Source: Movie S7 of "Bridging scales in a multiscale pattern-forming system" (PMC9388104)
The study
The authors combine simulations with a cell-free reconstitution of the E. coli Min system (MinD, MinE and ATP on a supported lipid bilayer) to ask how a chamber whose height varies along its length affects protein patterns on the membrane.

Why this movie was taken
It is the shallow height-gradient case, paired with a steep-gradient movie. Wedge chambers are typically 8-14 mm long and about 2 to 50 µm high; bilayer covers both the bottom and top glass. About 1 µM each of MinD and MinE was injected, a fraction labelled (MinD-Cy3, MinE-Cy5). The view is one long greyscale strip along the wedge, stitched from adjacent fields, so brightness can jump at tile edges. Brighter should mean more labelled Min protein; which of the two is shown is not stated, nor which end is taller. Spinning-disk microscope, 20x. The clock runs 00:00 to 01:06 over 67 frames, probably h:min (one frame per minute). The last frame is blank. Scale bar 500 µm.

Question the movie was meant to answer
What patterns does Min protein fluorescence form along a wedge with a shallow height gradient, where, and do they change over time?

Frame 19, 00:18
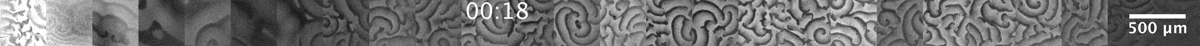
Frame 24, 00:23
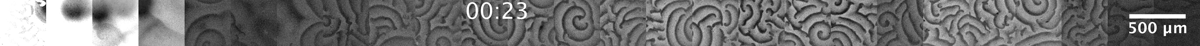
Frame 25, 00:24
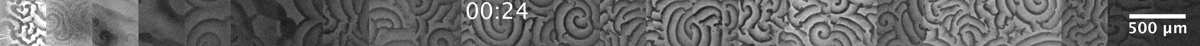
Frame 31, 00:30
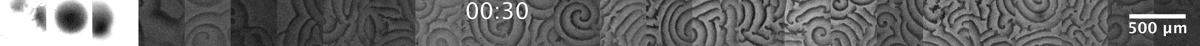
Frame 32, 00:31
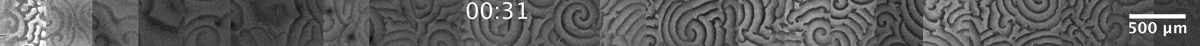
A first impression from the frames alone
Nearly frozen spirals whose frame-to-frame creep has opposite sign in two parts of the wedge. Seen: arms shift only a few µm per one-minute frame. In the middle they creep inward, against their sharp release edges. Toward the scale-bar end the creep turns outward after about 00:30. Inference: this is stroboscopic aliasing, with periods just above one minute (or a fraction of it) in the middle and just below it near the scale-bar end. The creep sign would then act as a sensitive meter of a local period gradient, possibly set by height, that also drifts with time. The alternative is truly slow or inwardly propagating waves, which would be stranger.

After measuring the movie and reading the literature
Frozen protein spirals hint at a rhythm gradient
In one wedge-shaped chamber, spirals of bacterial Min proteins look almost frozen, creeping inward in most of the wedge and outward at one end, probably because each turns about a whole number of times per one-minute frame, a little faster toward that end.

No test here measured motion within a minute. The direct one, time lags across tile seams, failed, so the true period and the cause of what follows are inferred.

What is seen is firm. Min proteins form spirals that send waves outward. At one frame a minute the spirals look nearly frozen. I measured each wave's shift between frames, signed by its sharp edge, with a method that recovered known shifts in synthetic spirals. In the last 15 frames, 10 of 18 measurable tiles crept inward in every frame, the 5 nearest the scale bar outward in every frame, and 3 between them were mixed. The creep falls smoothly along the strip (rank correlation -0.96). Reversal came between frames 22 and 34 in those five tiles, but the one core followed through it flipped only near 00:50.

The waveform did not turn round: at that core the steep edge faced outward in 86-95% of pixels throughout. In two-colour Movie S3, MinE lies toward that sharp side of MinD, known to be the rear of a Min wave. An added check points the same way: tiny frame-to-frame jitter is shared with the same sign by inward and outward tiles (r=0.43, beaten by 0 of 45 shifted controls), as uneven frame intervals would cause if all waves really run outward. It is a weak effect per tile, its size ratio is off, and in Movie S6 it held in 2 of 3 comparisons.

So the inward motion is probably a wagon-wheel effect. With one turn per frame, periods run from about 71 to 56 s; published waves imply about 130 s at room temperature and 34 s at 37 °C. Two turns per frame is not excluded.

The proposed link to height is not established. The sign flip appears in 0 of 3 other movies. Movie S6 shares the gradient's direction, but with equal slope per millimetre at half the tilt. S5 shows no gradient and S3 the opposite. Frequency seems to rise with time in 18 of 18 tiles by fit, yet two cores were not steady.

The paper does not report this in the passages and figures examined. By eye, this file matches the steep panel of Fig. S4, opposite to its caption. The nearest paper, PMC8175580, analysed oscillation periods at fixed heights; new here is a gradient within one wedge. The practical lesson is not to read direction or period from one-minute kymographs. Imaging a few positions every few seconds would settle it.

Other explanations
1. Truly slow waves, inward in most of the wedge (n=0; ~6%). For: no sub-minute data; seam test failed; S3 alone would fit 4-min waves moving normally. Against: same edge orientation in both creep directions; shared same-sign jitter; apparent speed <0.1 µm/s near the flip, against 0.3-1.4 µm/s published without crowders.
2. Stage drift, stitching or compression (~2%). Against: creep is radial about cores, 50/50 frames for two spirals.
3. Uneven frame timing as main cause (~2%). It likely supplies the jitter and could add to a common drift, but cannot give opposite signs in one frame.
4. If aliasing holds, gradient set by local height alone (~25%). For: monotonic in main and S6. Against: equal slope per distance at two tilts; curves offset 0.05-0.07 when matched by height; S3 opposite; S5 no gradient.
5. If aliasing holds, gradient set by protein or E:D redistribution, inlet distance or ageing, with or without height (~60%). Fits drift with time; nothing in the movies measures concentration. The remainder is unknown.

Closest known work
Nearest: PMC8175580 (opened, passages). Same lab; Min patterns in chambers of fixed height, with dominant wavelength and oscillation period by autocorrelation (its Supplementary Figs 10, 11, which I could not view) from 30-60 s imaging. Same: pattern timescale against height. Left as new: a continuous frequency gradient inside one connected wedge, read from creep sign, and its drift over an hour.
PMC5217063 (opened): wavelengths and speeds at two temperatures; supplies the expected period; no height gradient.
PMC9883515 (opened, passages): bulk flow sets wave direction; a different cause.
PMC9177070, PMC8155659, PMC5473585: search hits, not opened. One aliasing search found no Min paper.

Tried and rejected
Tile-seam time lag for true direction and n: failed, controls equally scattered. S3 as a finer-sampled test: frames duplicated in pairs. Main and S6 on one frequency-height curve: no collapse, offset 0.05-0.07 cycle/min and twofold slope mismatch. Shared-jitter gain to fix n: ratio 0.55-0.57, fits no n well because noise differs between groups; the same test in S6 is mixed. Low, left tiles 0-5: coherence too low.

